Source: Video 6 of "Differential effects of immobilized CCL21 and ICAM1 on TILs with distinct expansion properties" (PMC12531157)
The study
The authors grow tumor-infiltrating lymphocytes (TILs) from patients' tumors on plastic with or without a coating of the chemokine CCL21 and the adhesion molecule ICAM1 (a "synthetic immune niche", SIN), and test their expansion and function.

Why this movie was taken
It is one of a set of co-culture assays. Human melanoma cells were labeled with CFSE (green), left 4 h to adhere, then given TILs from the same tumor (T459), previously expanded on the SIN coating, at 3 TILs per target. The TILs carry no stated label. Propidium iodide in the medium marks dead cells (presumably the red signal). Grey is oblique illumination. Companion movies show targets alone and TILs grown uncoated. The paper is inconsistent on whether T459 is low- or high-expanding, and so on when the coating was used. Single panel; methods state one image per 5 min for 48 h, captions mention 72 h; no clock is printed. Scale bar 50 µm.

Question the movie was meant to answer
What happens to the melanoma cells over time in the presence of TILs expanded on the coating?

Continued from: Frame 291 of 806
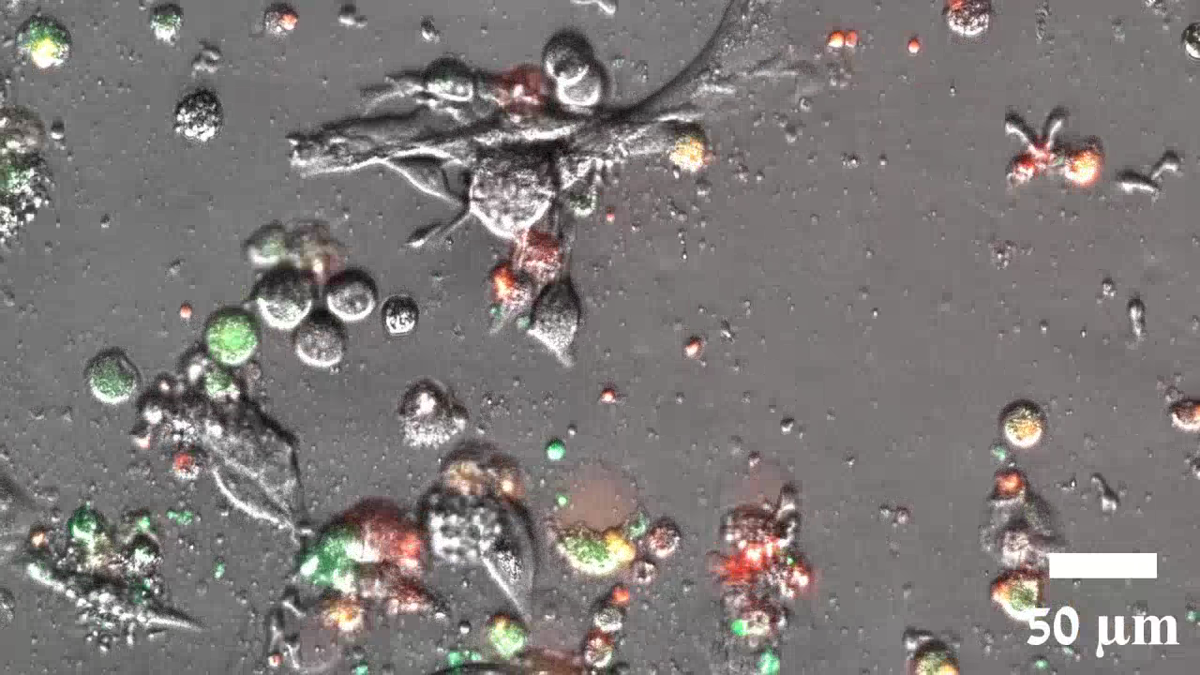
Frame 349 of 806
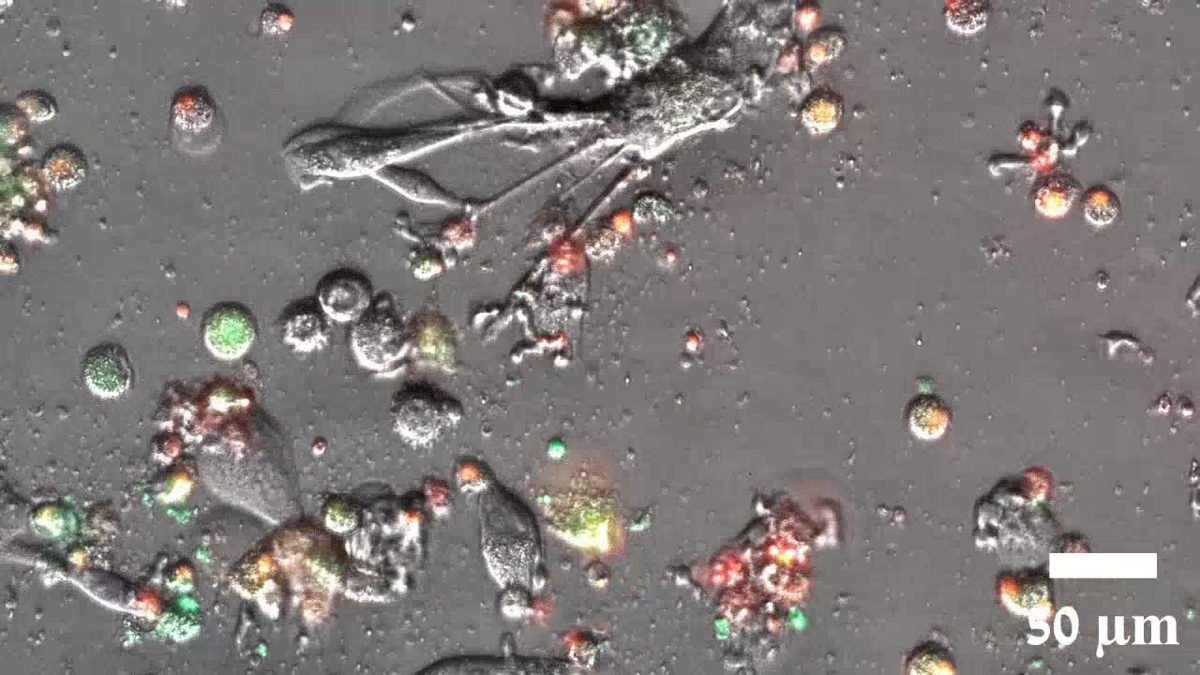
The TILs crowd a spread melanoma cell without yet killing it, while the giant cell turns migratory. The tailed survivor beneath the giant cell flattens into a smooth fan by frames 301–310. Elongated, probable TILs line its side by frame 320, and its surface is pitted by then, perhaps with vacuoles. It looks ragged at frame 349, but mainly because TIL-like bodies lie across it; its own outline stays spread and its body shows no clear propidium iodide. One elongated body at its edge does stain, so it may be a dying TIL or a fragment.

The giant cell's body shifts along its broad upper-right extension, pulling long tethers from older adhesions. Its surface roughens, but it excludes dye; migration or early injury would both fit.

The first spindle-shaped cell stays smooth below its now dye-positive corpses, favouring debris over early injury, and the second is also smooth and attached. The three round cells pile together, and two end roughened.

A lone blebbed cell at the upper left stains within a balloon by frame 330. Conversely, the lower chain's balloon disappears between frames 323 and 331, leaving a spreading CFSE-positive haze: probably final rupture.

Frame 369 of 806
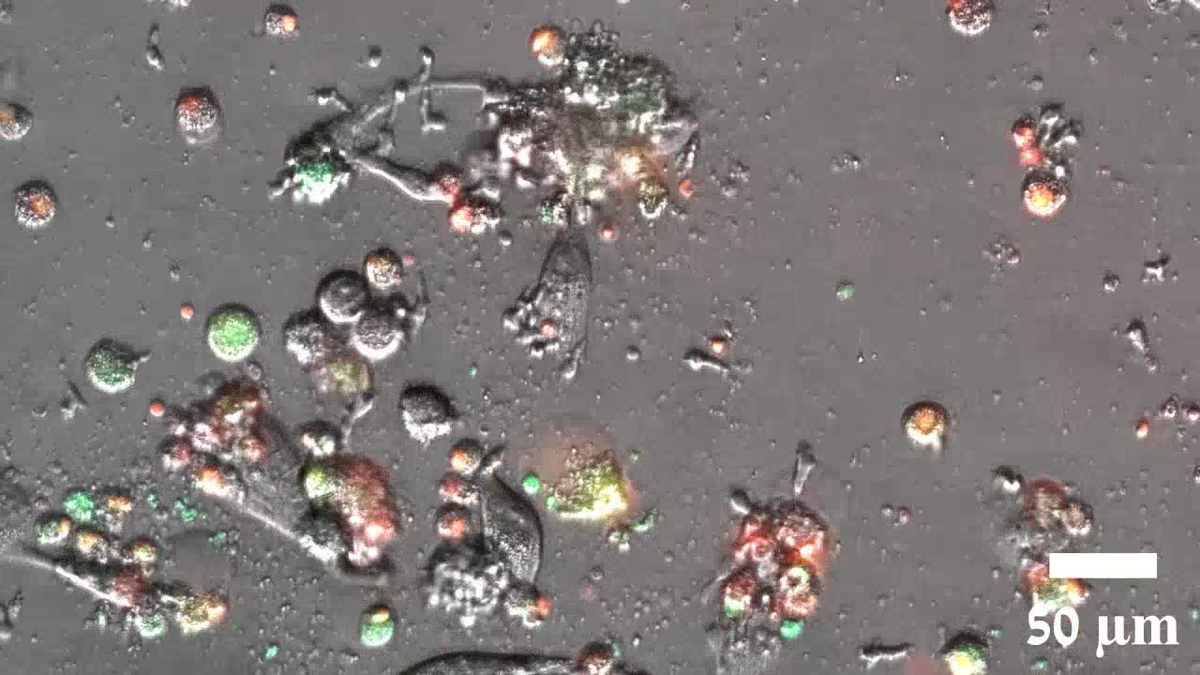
The giant melanoma cell, one of the longest-lasting spread survivors, now loses its adhesions and collapses. It is still stretched at frame 353, but by frame 355, about 10 minutes later at the stated interval, its body has pulled into a ragged mound with its CFSE-positive neighbour, drawing in the dye-positive corpses along its edge. Actomyosin contraction probably tore it free; the mound's main mass still shows no clear propidium iodide entry. The long cell joined to its far end goes at the same time: smooth at frame 353, it is ragged by frame 355 and a compact, blebbed CFSE-positive body by frame 359. A slender cell beside it stays smooth and stretched.

The fan-shaped cell narrows into a tapered, attached body that excludes dye, though TIL-like bodies still cling to it.

The heavily blebbed cell of the lower chain, dye-negative since its blebs grew large around frame 183, comes to rest against the second spindle-shaped cell by frame 361. Blebbing for some 15 hours with an intact membrane suggests that blebs alone do not mark a committed death. Both spindle-shaped cells stay attached, the first under a growing cap of corpses.

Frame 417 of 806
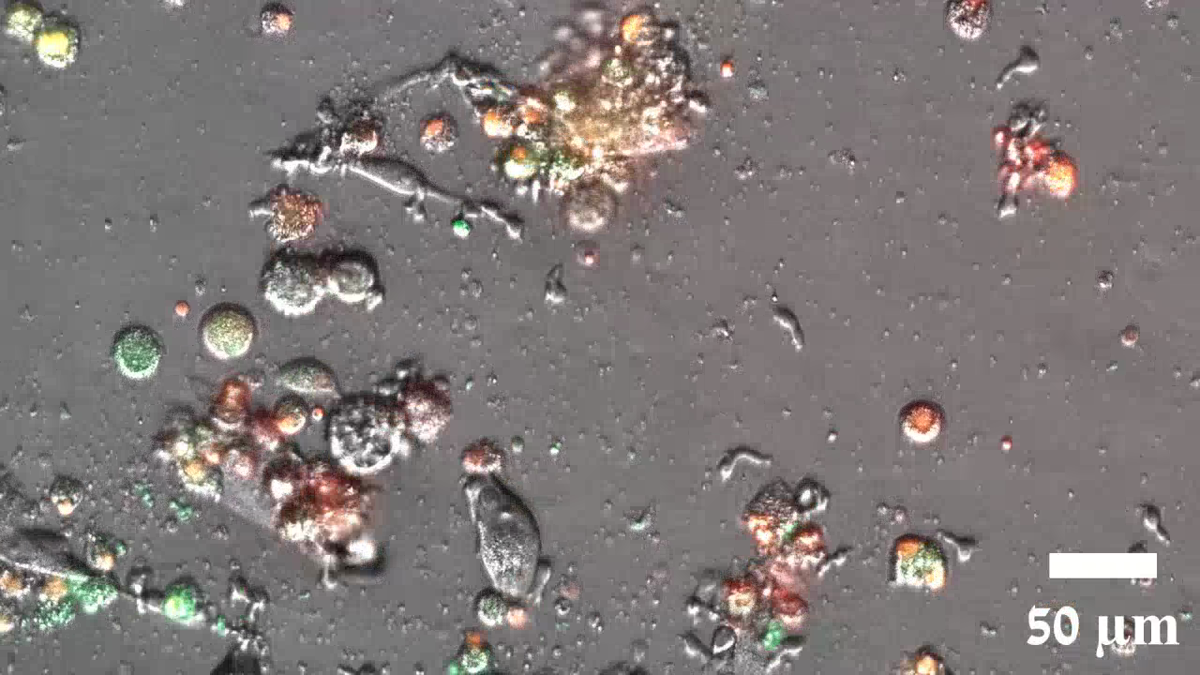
The TILs now engage the tapered survivor beneath the giant cell, and it loses its hold on the substrate. By frame 377 a dense cluster of elongated, probable TILs surrounds it; it is ragged from frame 385, shortens toward the mound by frame 409, and is no longer distinguishable by frame 417. This crowding before collapse supports TIL killing, although no synapse is resolved.

The giant cell's mound now shows propidium iodide widely by frames 401–417, roughly four hours after collapse at the stated interval, consistent with late membrane failure. A ballooned CFSE-rich corpse drifts into it around frame 393, so some signal is imported.

A smooth CFSE-rich round cell fails quite differently. Between frames 399 and 401, within about 10 minutes, it loses roughly a third of its CFSE signal as propidium iodide enters, without visible blebbing. CFSE-bound protein leaks as dye comes in, which fits direct lysis.

The heavily blebbed cell moves away from the second spindle-shaped cell, still excluding dye. Both spindle-shaped cells survive, the first as a flat, dye-free sheet under corpses. One supposed tether of the giant cell has a thick, smooth middle and outlasts its release, so it was probably a separate slender cell.

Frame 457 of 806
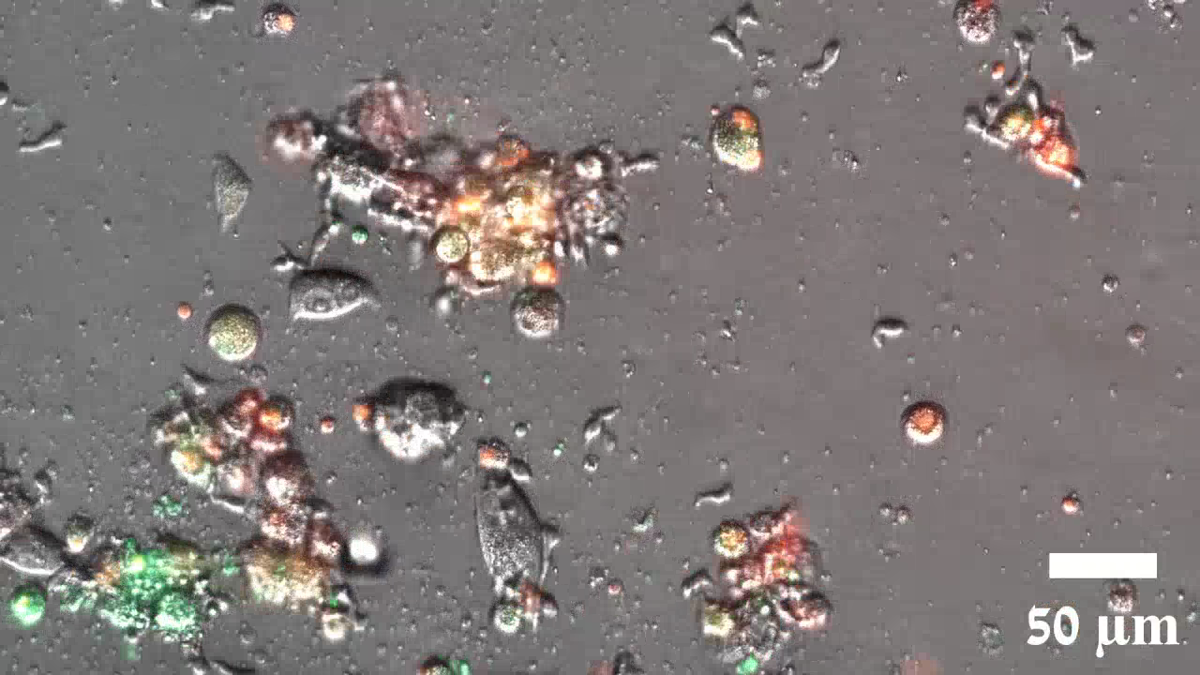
The giant melanoma cell's remains now lose their last anchorage. The long tether stretching from the mound holds through about frame 445 but is gone by frame 449; the mound contracts into a compact, dye-positive mass and by frame 457 lies against the neighbouring ragged cells. One of those is heavily blebbed and dye-free at frames 424–445 with TIL-like bodies at its edge; dye-stained corpses then lie across it, so I cannot tell whether it stains. The slender cell shows a smooth, tapered body at frame 444, confirming it was a separate cell, but becomes entangled in the mass by frame 457.

Death is still incomplete. A smooth round cell below the slender cell begins flattening around frame 437 and is well spread by frame 457, so rounding was again reversible. A small, weakly CFSE-positive tapered cell, probably the same one throughout, crawls rapidly between corpses. The second spindle-shaped cell also survives, and the first persists as a sheet under its corpses.

A dye-positive corpse bearing TIL-like bodies travels over 100 µm while a lone dead round cell stays put, so attached TILs may be dragging it.

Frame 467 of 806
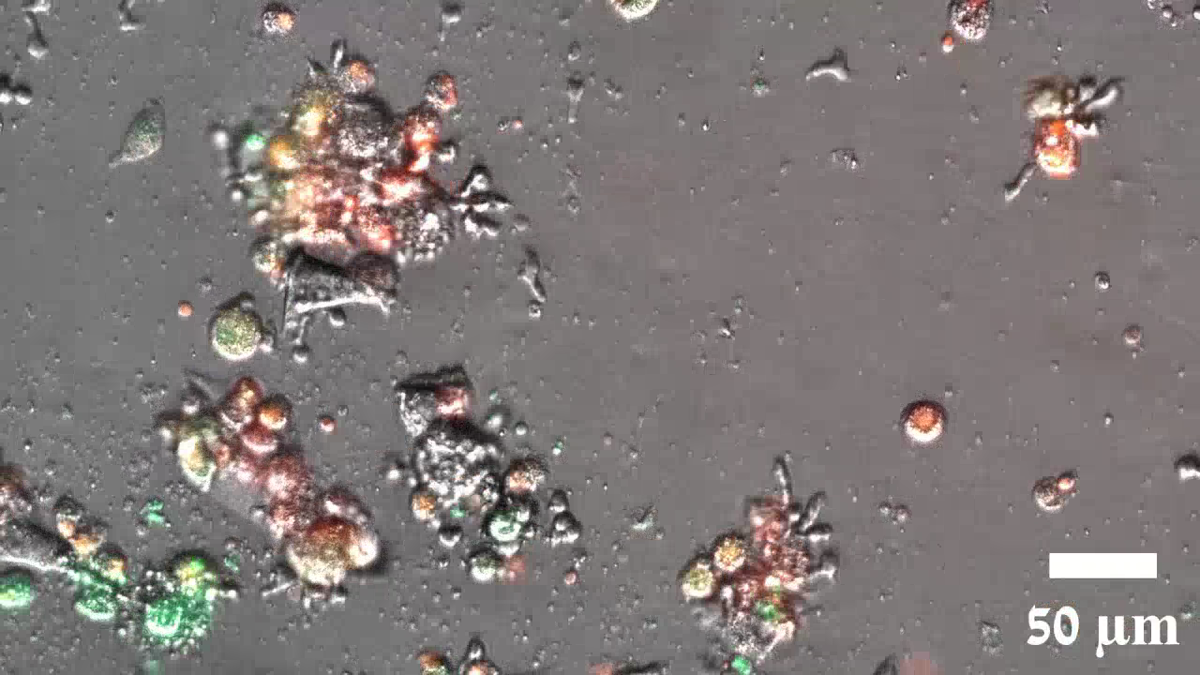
The second spindle-shaped melanoma cell, a durable spread survivor, now joins the death sequence. It is still attached at frame 461, with elongated, probable TILs at its lower end and a CFSE-positive corpse along its flank, but by frame 463, about 10 minutes later at the stated interval, its tapered body is gone, leaving a cluster of small rounded bodies. By frame 467 this lies against the heavily blebbed cell, which still excludes propidium iodide. As with the giant cell, contraction and adhesion loss probably came before membrane failure. The timing suggests TIL killing, but no synapse is resolved, and its earlier survival shows that contact alone was not enough.

The giant cell's remains and their neighbours compact by frame 460 and move against the newly spread cell. TIL-like bodies reach that cell's other side by frame 464, and it narrows with drawn-out edges, strained but still attached.

The tapered, weakly CFSE-positive cell keeps crawling. The round CFSE-positive cell that was lysed earlier still stains and keeps its outline, so a smooth shape is no proof of life.

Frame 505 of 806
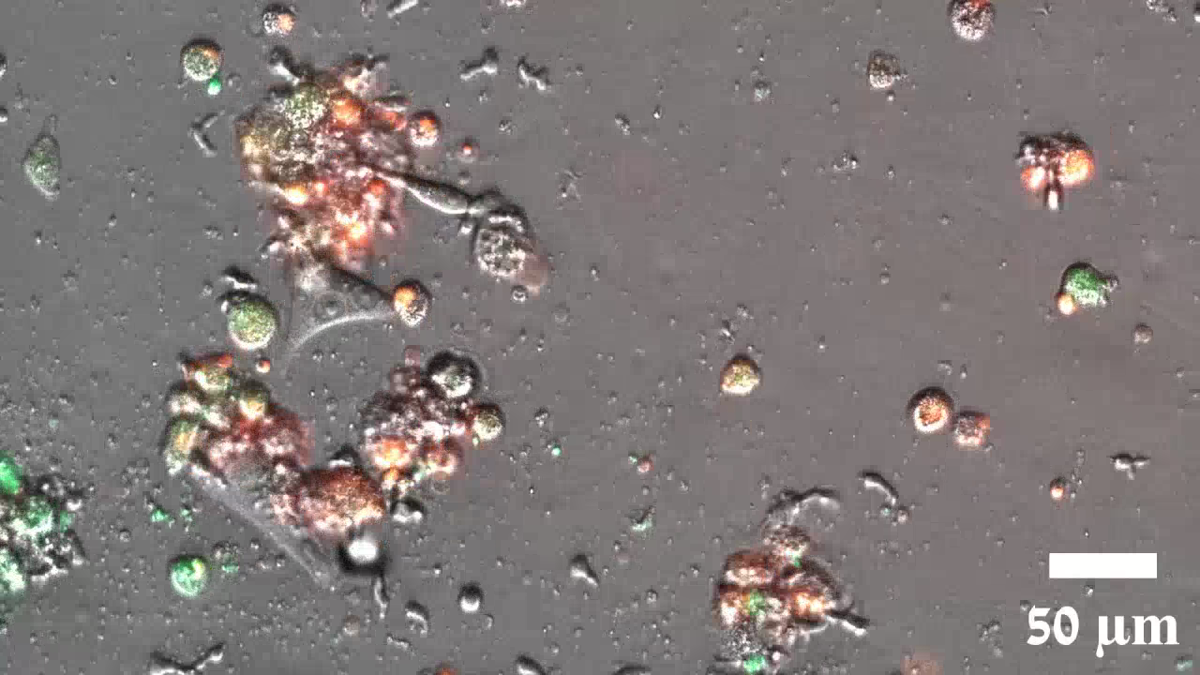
Melanoma survival now proves more resilient than single contractions suggest, while committed cells continue to lose their membranes. The strained cell below the giant cell's remains is pulled narrow at frames 467–473 but reopens from frame 480 and ends as a thin, smooth fan, excluding dye. Its narrowing was therefore reversible, perhaps from traction by the moving corpses, and TIL-like bodies along its edge have not killed it. A slender, tapered process also emerges from the mound by frame 499 and lengthens, probably the entangled slender cell, still alive.

The heavily blebbed cell fares differently. Its dome still excludes dye at frame 485, with the second spindle-shaped cell's fragments and TIL-like bodies against it; it joins the neighbouring corpse chain and propidium iodide is widespread in the merged mass by frames 493–505. If the dye marks its own failure rather than that of older corpses mixed in, membrane loss came about 26 hours after its blebs grew large. A flat, dye-free sheet also extends beneath that chain, probably the first spindle-shaped cell.

The lysed round CFSE-positive cell stays put and still stains.

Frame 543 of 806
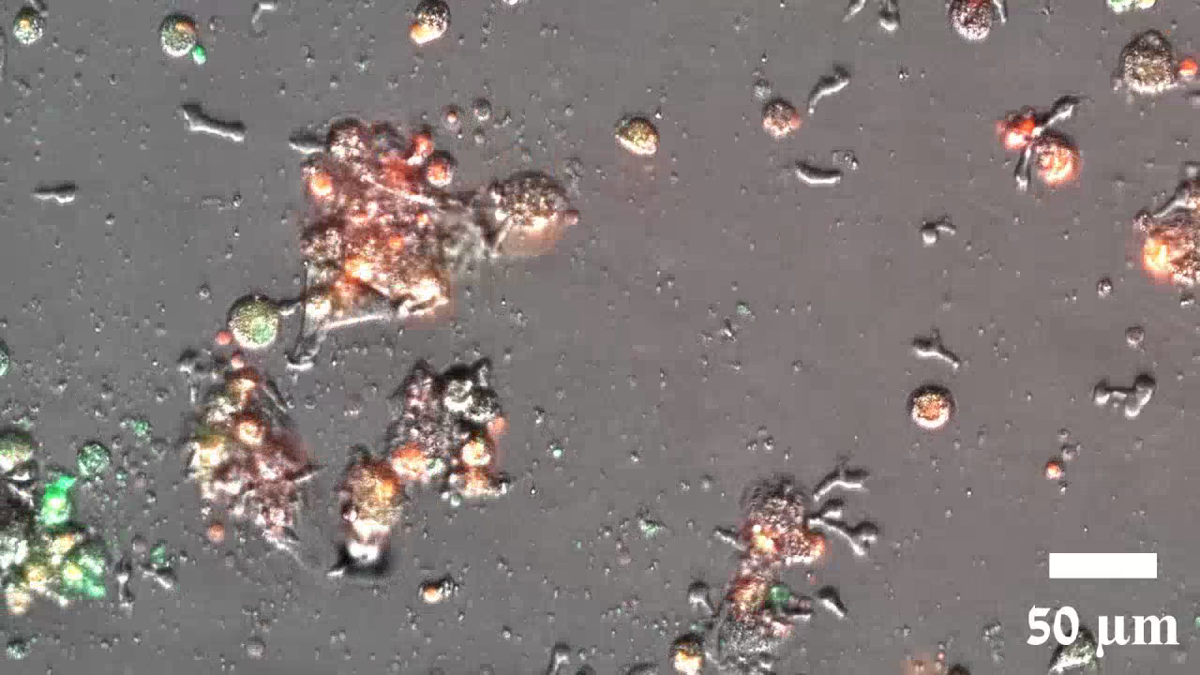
The remaining spread melanoma cells now lose ground, beginning with the slender cell. Its body is smooth and thick through frame 511, thins behind a long process by frame 524, then is rough by frame 537 with TIL-like bodies at its tip; only a strand among the corpses remains distinguishable by frame 543. This could be death or burial in the moving mass.

The flat sheet beneath the lower chain, probably the first spindle-shaped cell, shows less of itself between frames 523 and 543 as the chain splits, with TIL-like bodies along its edge. Its outer tip stays anchored in the same place, so it may be partly covered rather than retracted. The thin fan holds through frame 537, but by frame 543 it is narrower, with corpses across it and a TIL-like body at its corner. Because it reopened before, I would not call this death.

The TILs remain motile, several attached by one end to dye-positive corpses. The tapered crawler leaves the field around frame 524, so its disappearance is not killing. The lysed round CFSE-positive cell is unchanged.

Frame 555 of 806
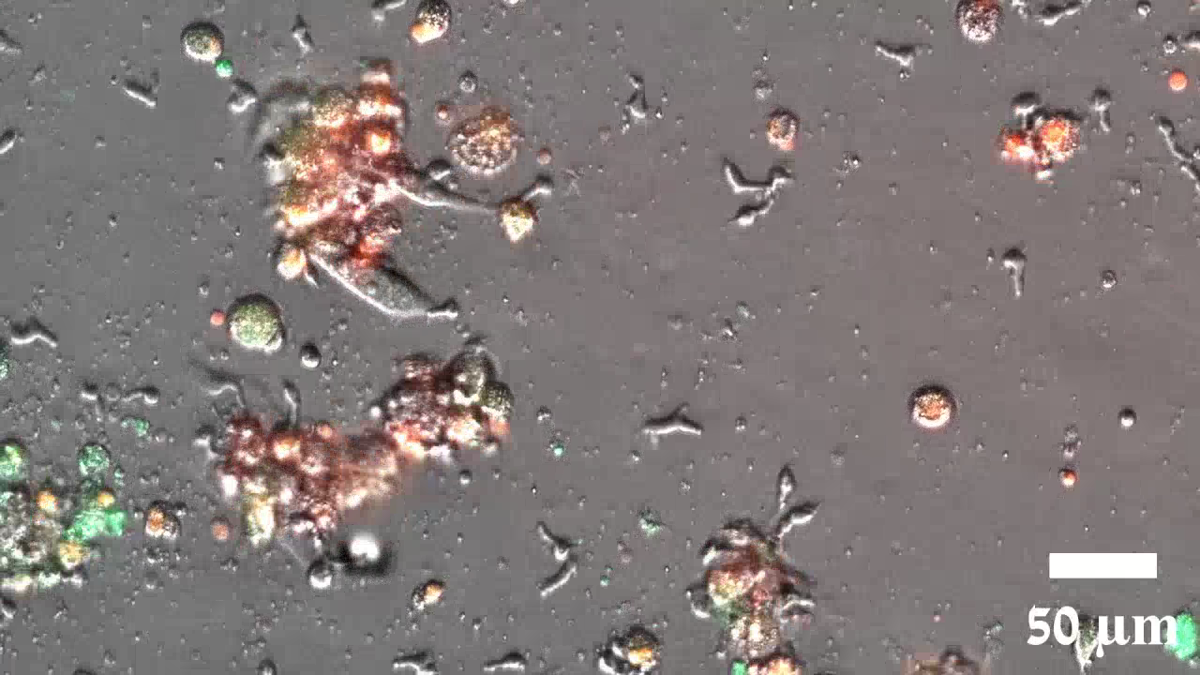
Two melanoma cells that seemed to be losing ground prove still alive, so burial in the corpse mass better explains the slender cell's disappearance than death. Its process extends again from the mound by frame 547, and a smooth, tapered body is clear behind it by frames 553–555. The thin fan also recovers, but as a different shape: it is triangular at frame 545, then a thick, smooth spindle by frame 551, still excluding dye with TIL-like bodies at its tip. It probably keeps intact adhesions and contractility while rearranging them.

The TILs seem to act on corpses mechanically. A small dye-positive corpse has an elongated TIL attached at frames 547–549 and by frame 553 lies at the slender cell's tip, a net shift of some 50 µm in about 20 minutes; it still carries a TIL-like body at frame 555. The lone dead cell does not move over the same frames, so lymphocyte traction is likely. The lower corpse groups fuse by frame 555, and the blebbed cell beside the mound detaches, its dye-stained balloon fading.

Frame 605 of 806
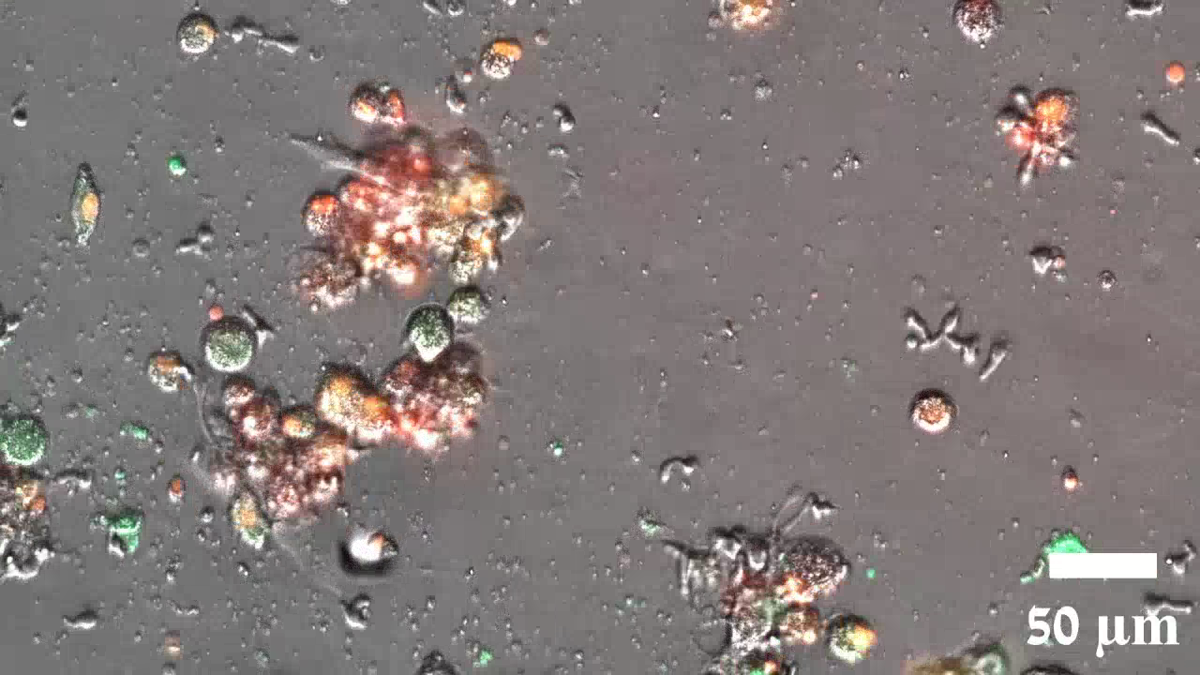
The thin fan, a melanoma cell that twice recovered, now undergoes the clearest death in some time. It is still a smooth spindle at frame 573 despite a TIL-like body at its tip, and is narrower but stretched at frames 579–581 with TIL-like bodies at its ends. By frames 583–585 it is a dark, rough ball with elongated bodies against it; a clear balloon swells by frame 587, faint propidium iodide appears around frame 593, and by frame 597 the corpse is detached and stained. Collapse to staining takes about an hour at the stated interval, faster than in the giant cell. TIL killing is likely, though no synapse is resolved.

The mound then shifts, rotates and compacts, probably because it lost an anchor. The slender cell's process thins to a fibre by frame 597, but by frame 605 a tapered process emerges from the opposite side, so the cell may persist.

The lysed round CFSE-positive cell has lost most of its propidium iodide signal by frame 575, probably as nucleic acid degrades, so an unstained body can be an old corpse. A teardrop-shaped CFSE-positive cell on the lower corpses excludes dye despite TIL contact. A tapered CFSE-positive cell, perhaps the returning crawler, enters with a dye-like spot, possibly engulfed or adherent debris.

